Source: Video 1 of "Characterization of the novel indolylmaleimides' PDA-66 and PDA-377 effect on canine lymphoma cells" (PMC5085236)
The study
The authors add two synthetic arylindolylmaleimides, PDA-66 and PDA-377, analogues of the GSK-3 inhibitor SB-216763, to two canine B-cell lymphoma cell lines and test what they do to the cells, compared with solvent (DMSO) controls.

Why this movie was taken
It is part of the check of cell morphology by live imaging. CLBL-1M cells, a line re-derived from CLBL-1 lymphoma cells grown in mice, are cultured in a 96-well plate with 2.5 µM PDA-66; the companion movie shows 0.1 % DMSO. Single panel, greyscale transmitted light on an inverted microscope at 37°C and 5 % CO2, no fluorescent marker. One picture every 15 min; the caption states 36 h of monitoring, and the file has 135 frames. No clock is printed. Scale bar 75 µm.

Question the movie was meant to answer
Do the shape, size, number or behaviour of the cells change over time in this culture condition, and if so how?

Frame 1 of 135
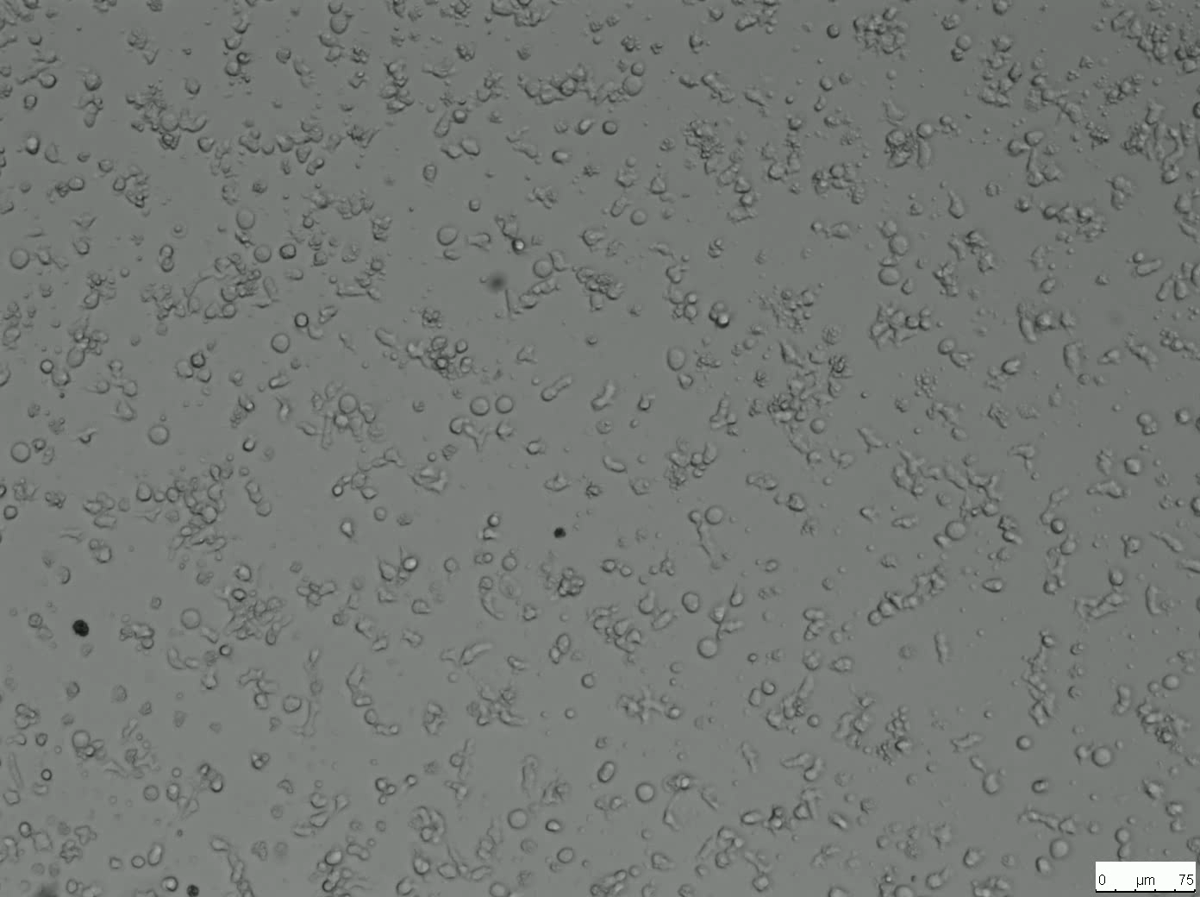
The culture is a suspension of CLBL-1M cells, malignant canine B lymphocytes that settle on the well floor without forming an epithelium-like sheet. In lymphoid cells generally, cortical actomyosin pushes out a leading front and gathers a trailing uropod, giving polarised "hand-mirror" shapes, while a cell entering mitosis loses polarity, swells and rounds so that its microtubule spindle can separate the chromosomes. PDA-66 derives from a GSK-3 inhibitor, and related work on other cancer cells suggests it also impairs microtubule assembly and mitosis. The movie therefore asks whether these cells keep crawling and dividing, or round up, arrest and die.

At this start the population is mixed. Many cells are elongated, bent or tailed, which suggests active polarity, though one frame cannot prove movement. Others sit in loose clusters, probably held by weak cell-cell adhesion. Scattered smooth, round cells, roughly 15–20 µm across, are larger than their neighbours; they are probably in or near mitosis, but swollen dying cells could look similar without a DNA marker. Small, grainy bodies among them are probably fragments of dead cells, so some death precedes filming. With treatment identity not fully certain, this is the baseline, not yet evidence of a drug effect.

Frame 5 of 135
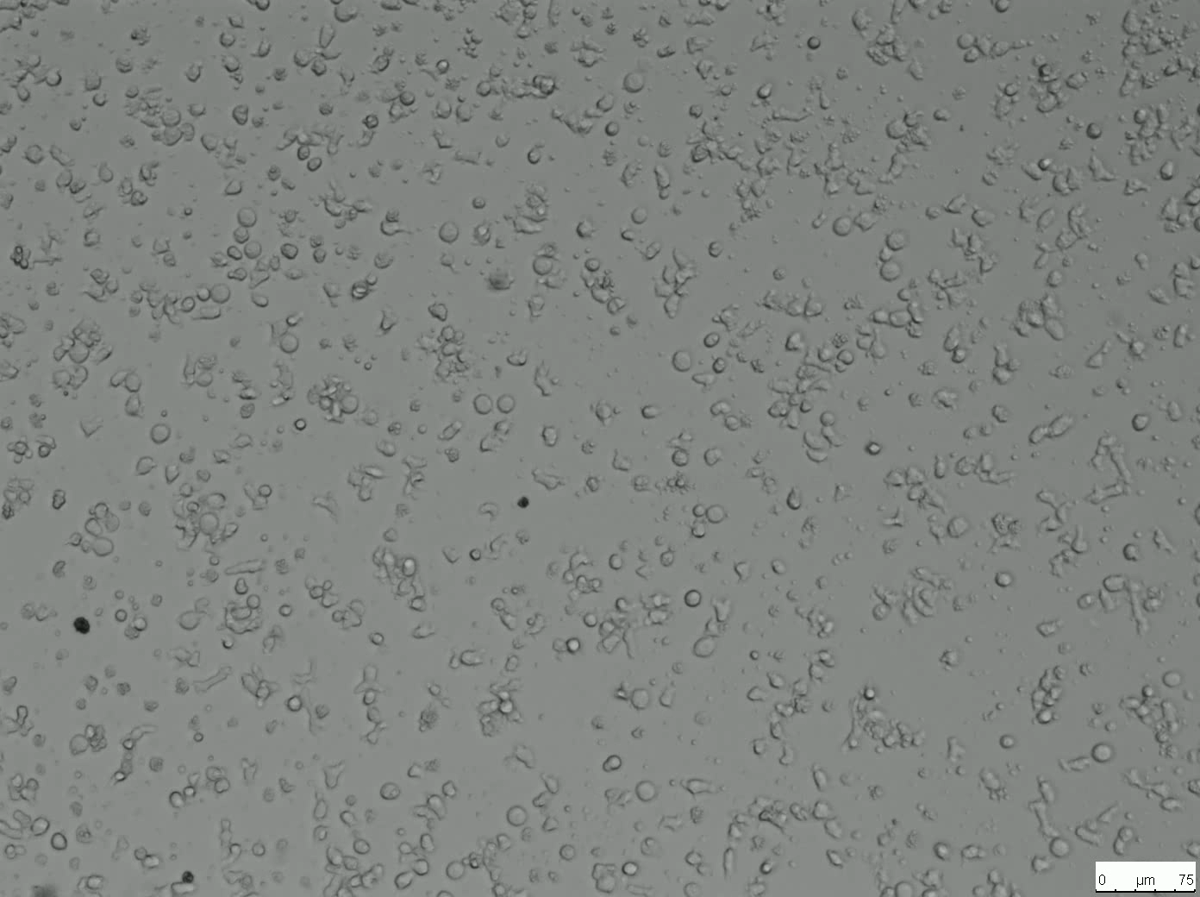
The lymphoma cells are actively motile. Over this hour, elongated and tailed cells change outline and place, and the loose clusters lose their earlier arrangement and re-form with different outlines. Drift of the medium is unlikely to explain this, because many large round cells stay almost exactly where they were while their neighbours rearrange around them. The motile cells are therefore probably still cycling cortical actin and myosin between front and uropod, and their contacts are weak enough to break and remake within minutes.

The large round cells neither move, re-polarise nor visibly divide; one adjacent pair near the centre keeps the same size and spacing throughout. This weakens my earlier preference for mitosis, since normal mitotic rounding usually ends in about an hour. Their smooth, pale interiors fit swollen, dying cells at least as well, though mitotic arrest remains possible. Because they were already round at the start, they do not yet show a drug response. Overall contrast shifts with focus, so I would not read it as a change in cell state.

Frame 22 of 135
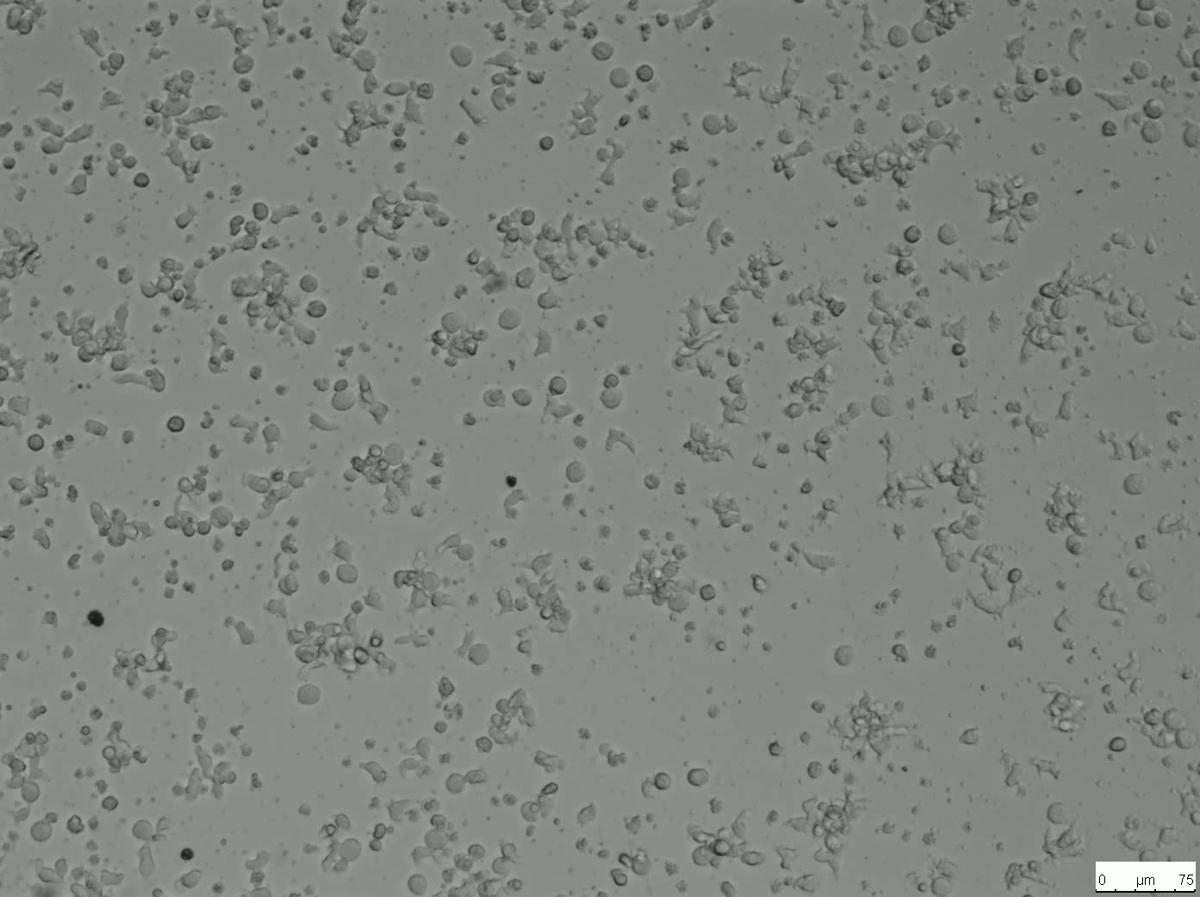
The lymphoma cells are aggregating. Over about four hours, scattered cells and small loose groups have gathered into fewer, larger clusters with open floor between them. Clusters form at many separate sites, and the three dark debris particles behave differently from one another: one stays put while the others shift by roughly 15-25 µm. The cells' own crawling and collision, with contacts that now last longer, explain this better than a current, which would carry loose particles together. In other lymphoid cells, homotypic adhesion of this kind often depends on the integrin LFA-1 binding ICAM-1; that is a guess here. Clusters still change outline, and many cells remain tailed or bent, so cortical actomyosin is still working and there is no population-wide rounding.

Some round cells stay outside this traffic. Two isolated, dark-rimmed ones near the debris hold position for over two hours without visibly dividing, which fits mitotic arrest or death better than normal mitosis. Clustering leaves cell number hard to judge, and since untreated lymphoma cells can also aggregate, this is not evidence of a PDA-66 effect.

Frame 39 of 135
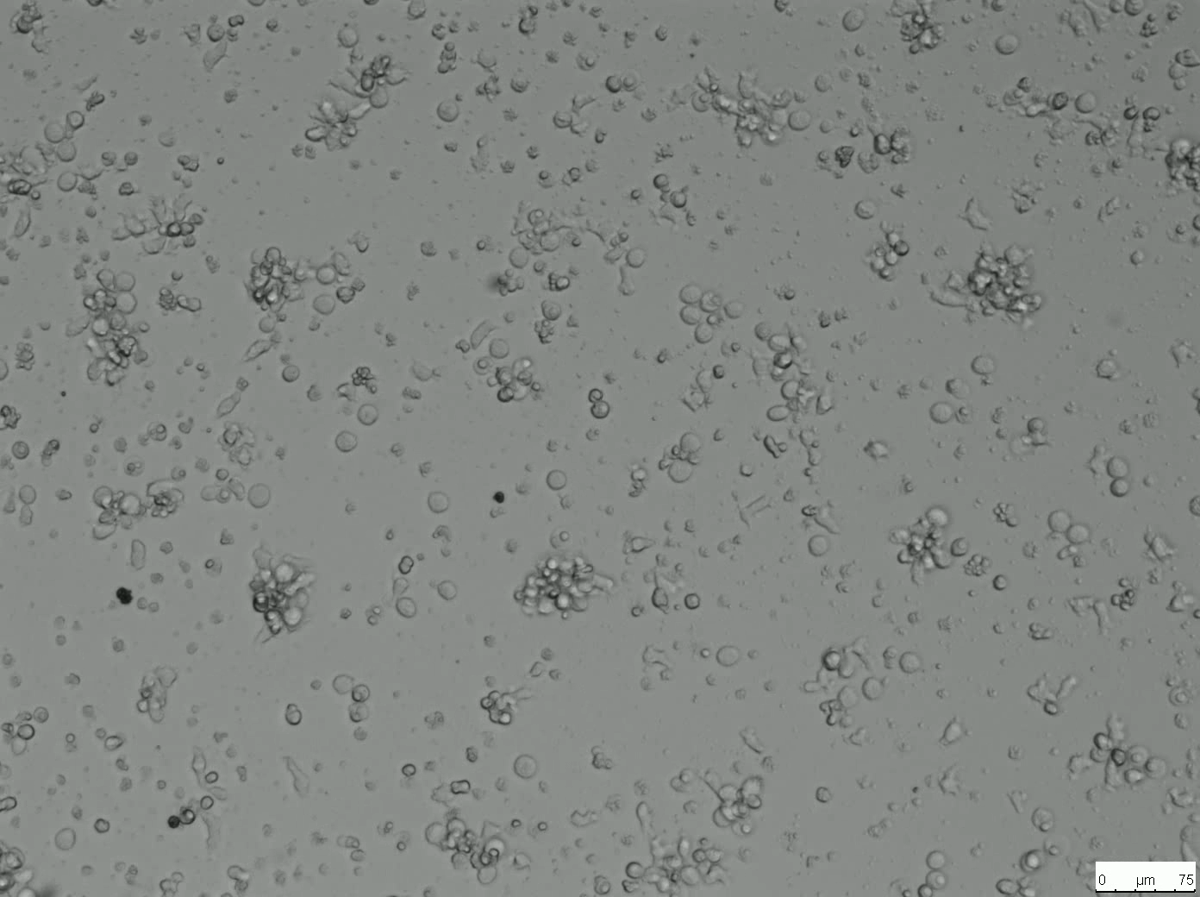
The lymphoma cells are consolidating their aggregates. Over about four hours, loose groups have become fewer, thicker clusters. One neighbouring pair fused into a single mass, while other clusters travelled tens of micrometres across the floor as units. Contacts first read as weak now hold whole groups together under traction. Member cells that still extend tails at the edges probably pull the clusters along by cortical actomyosin. The debris supports this: one dark particle is shifted about 25 µm within 15 minutes when a cluster touches it, and a second moves about as far over 45 minutes with tailed cells attached, while the third, away from these contacts, moves much less. A current is therefore unlikely.

Large, smooth, pale round cells now look more numerous, singly, in small groups and at cluster edges, though sharper focus on their rims may exaggerate this. They could be swelling, mitotically arrested or failing to divide. I see no clear cleavage furrow, but 15-minute sampling and crowding could hide divisions. One isolated dark-rimmed cell, fixed for hours, is no longer recognisable as an intact cell there, which fits death or displacement. The culture remains motile, without population-wide collapse.

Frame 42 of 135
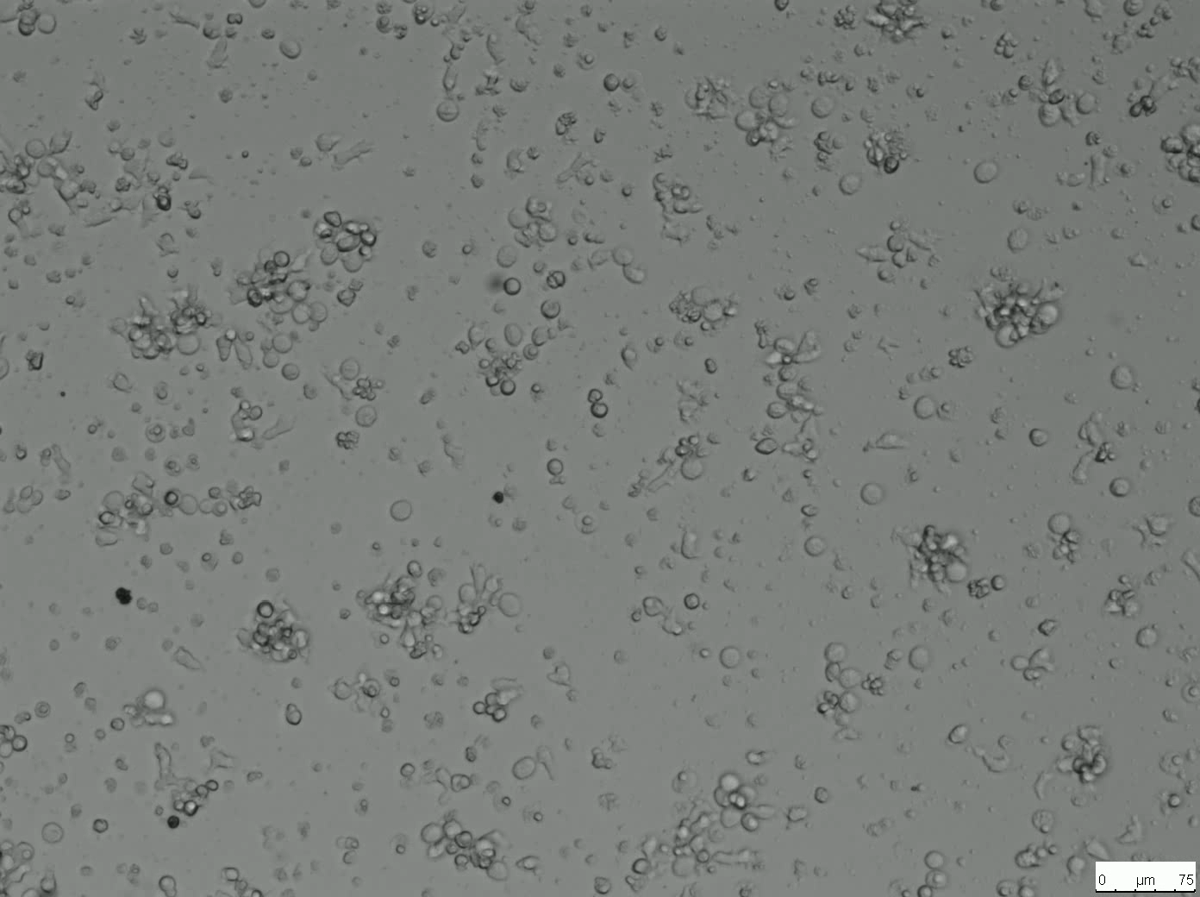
Some of the large, pale round cells are now breaking up, most likely by apoptosis. One beside a left-hand cluster goes from smooth to scalloped at its rim, then shrinks within half an hour to a compact, grape-like body on the same spot. A second, isolated cell gives way to a similar body between two successive pictures. In apoptosis elsewhere, caspases cleave ROCK1, and the resulting actomyosin contraction drives blebbing like this. These cells were therefore not all just waiting to divide, and many of the grainy bodies are probably their remains. Whether they die from arrested mitosis or interphase is unknown, and without the control the deaths cannot be blamed on PDA-66.

The living cells still crawl vigorously. The central cluster travels roughly 100 µm, stretches, and separates into two groups, while another touches its neighbour and pulls away. I overstated cluster cohesion earlier: contacts transmit traction but remain reversible.

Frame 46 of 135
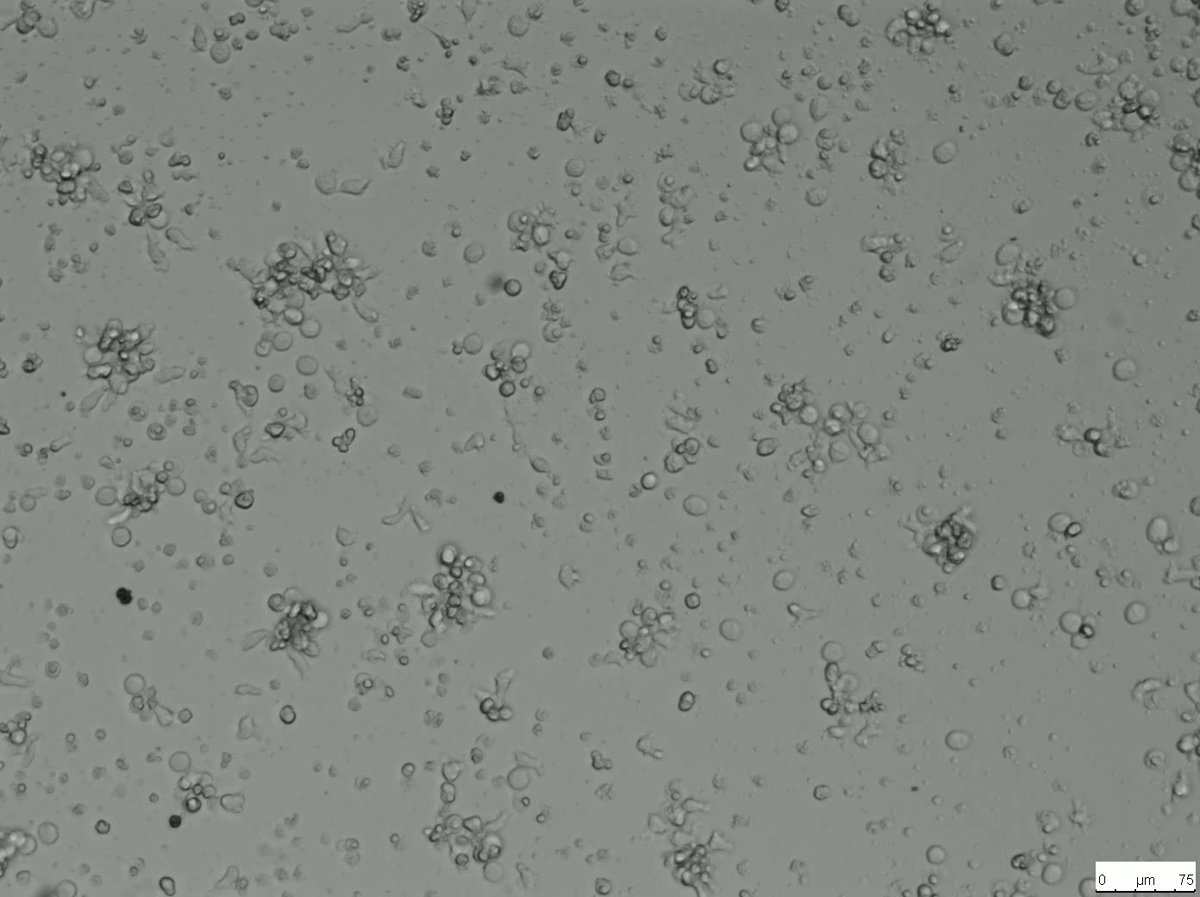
The lymphoma cells are drawing neighbouring clusters together, and three pairs merge within this hour. The two upper-left clusters touch and become one broad mass, and the adjoining pair compacts into a rounder group. The central cluster's two halves, which I described as separating, rejoin within half an hour, so that split was only a transient stretch. The dark debris stays fixed, so traction by tailed edge cells, probably driven by actomyosin, explains the mergers better than flow.

One isolated pale cell near the central cluster has most likely divided. It is smooth and about 20 µm across, then is replaced in 15 minutes by two smooth, similar bodies of roughly half its width. These stay side by side, and by the end lie as two tailed cells touching at one end. Equal, smooth products that re-polarise fit daughter cells far better than apoptotic fragments, although the furrow itself fell between pictures. Some rounded cells can therefore still complete mitosis. Death continues beside it: in a long-standing dark-rimmed pair above the debris, the larger cell shrinks abruptly to a small bead beside grainy remains. Several pale cells beneath the upper-left mass stay round. Most clusters and tailed cells still move.

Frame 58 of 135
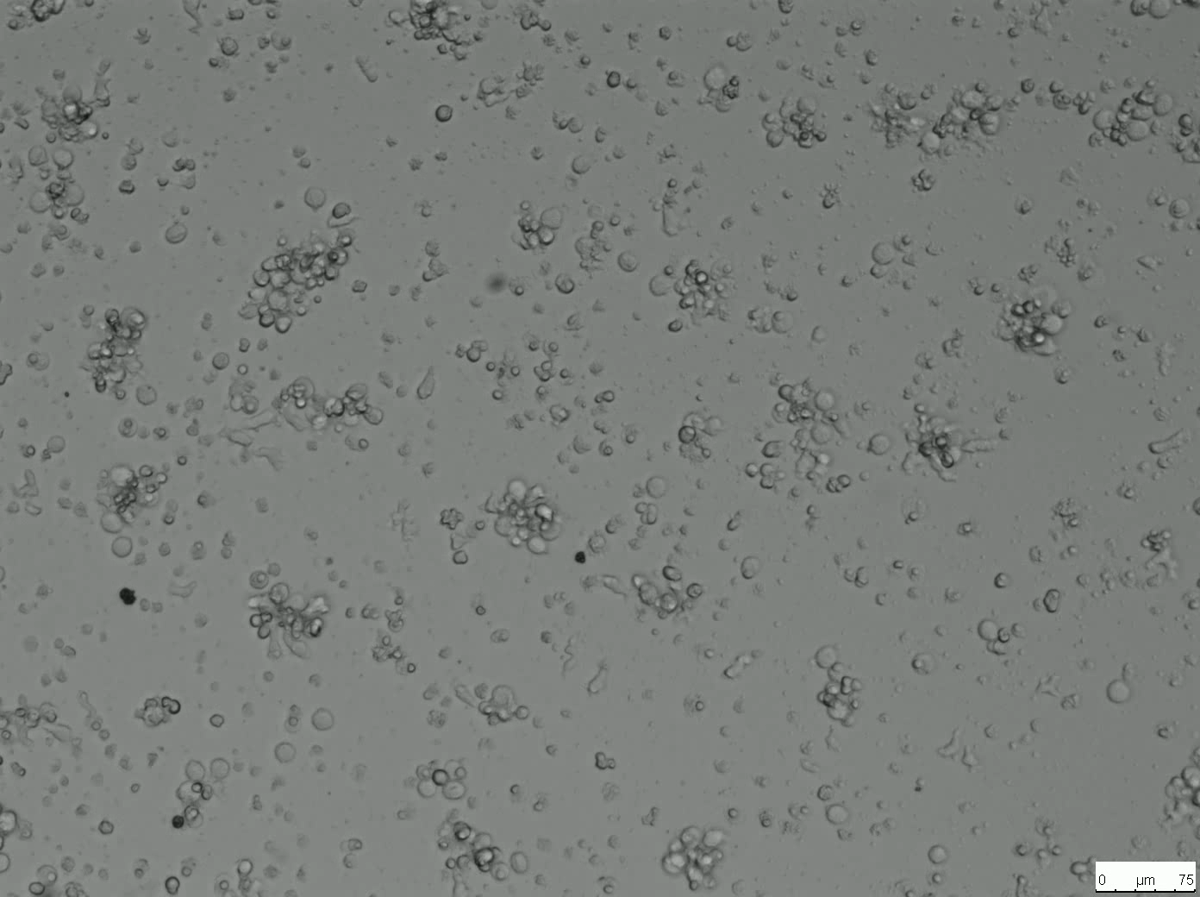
The lymphoma cells pull hard enough, as a group, to move an object on the floor. In these three hours the central cluster wanders, covering roughly 120 µm in half an hour, reversing, then drifting back. It runs into a dark debris particle, holds it, and leaves it about 80 µm from its starting place, most of that within 15 minutes, while the other dark particles stay put. Movement of the particle only under cell contact further argues against flow. The repeated reversals suggest that no shared chemical cue steers the group; its path probably reflects shifting tugs between independently polarised members.

Other clusters still join, as in the upper right. The large upper-left mass compacts and loses most of its projecting tails, perhaps because contacts tighten or members depolarise. Outside the clusters, activity is thinning: about half of the isolated cells and bodies now keep the same place and outline from one picture to the next, against about a quarter in the first hour. Tailed cells persist, so motility has not stopped, but a growing share of the single bodies are probably dead or dying. Some pale round cells persist, while a group of them above the central clearing is reduced to small, bead-like bodies, probably by apoptosis.

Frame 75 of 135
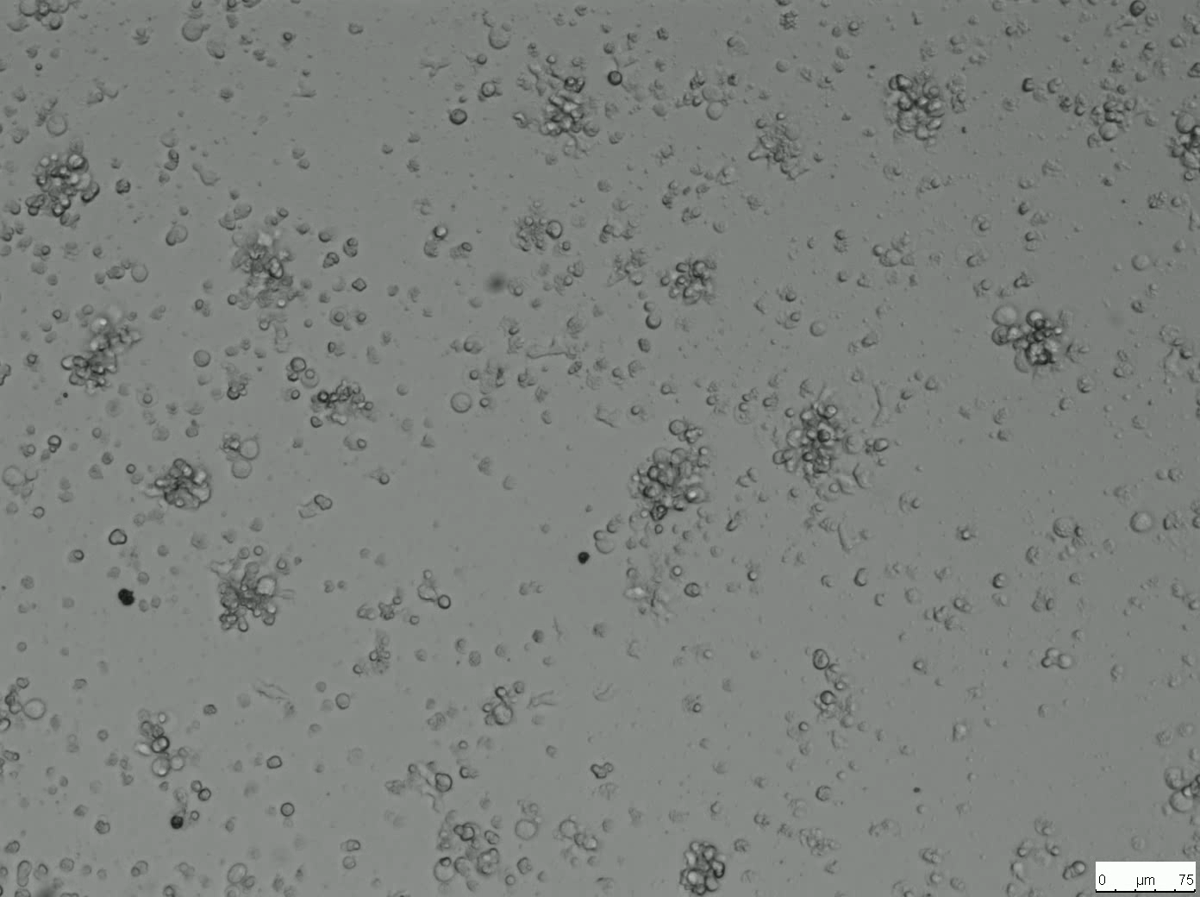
The lymphoma cells keep pooling into compact clusters over these four hours, while the floor between them fills with bodies that no longer move. To the right of centre, a loose group and its tailed neighbour become one mass within about 45 minutes. The upper-right pair and the upper-left edge pair also merge. The central cluster swings back and forth by roughly 100 µm, bridges to the tailed group beside it, then moves toward the merged mass. That small group is afterwards reduced to a pale remnant, so the cluster probably absorbed most of its cells. It touches the dark particle again but barely shifts it, so dragging needs a firm grip, not mere contact. The large upper-left mass stretches, sends out arms and shrinks, so its earlier loss of tails was not lasting depolarisation.

About 60% of isolated bodies now hold place and outline between pictures, so loss of active single cells is becoming the general trend. Several isolated pale round cells are no longer where they were, through death, movement or division. New ones still form: above the central clearing, an elongated crawling cell draws in its extensions and within about half an hour is smooth and round, as in mitotic entry. Intact pale cells nevertheless look fewer while small bodies remain plentiful, which favours continuing death but does not show its cause.

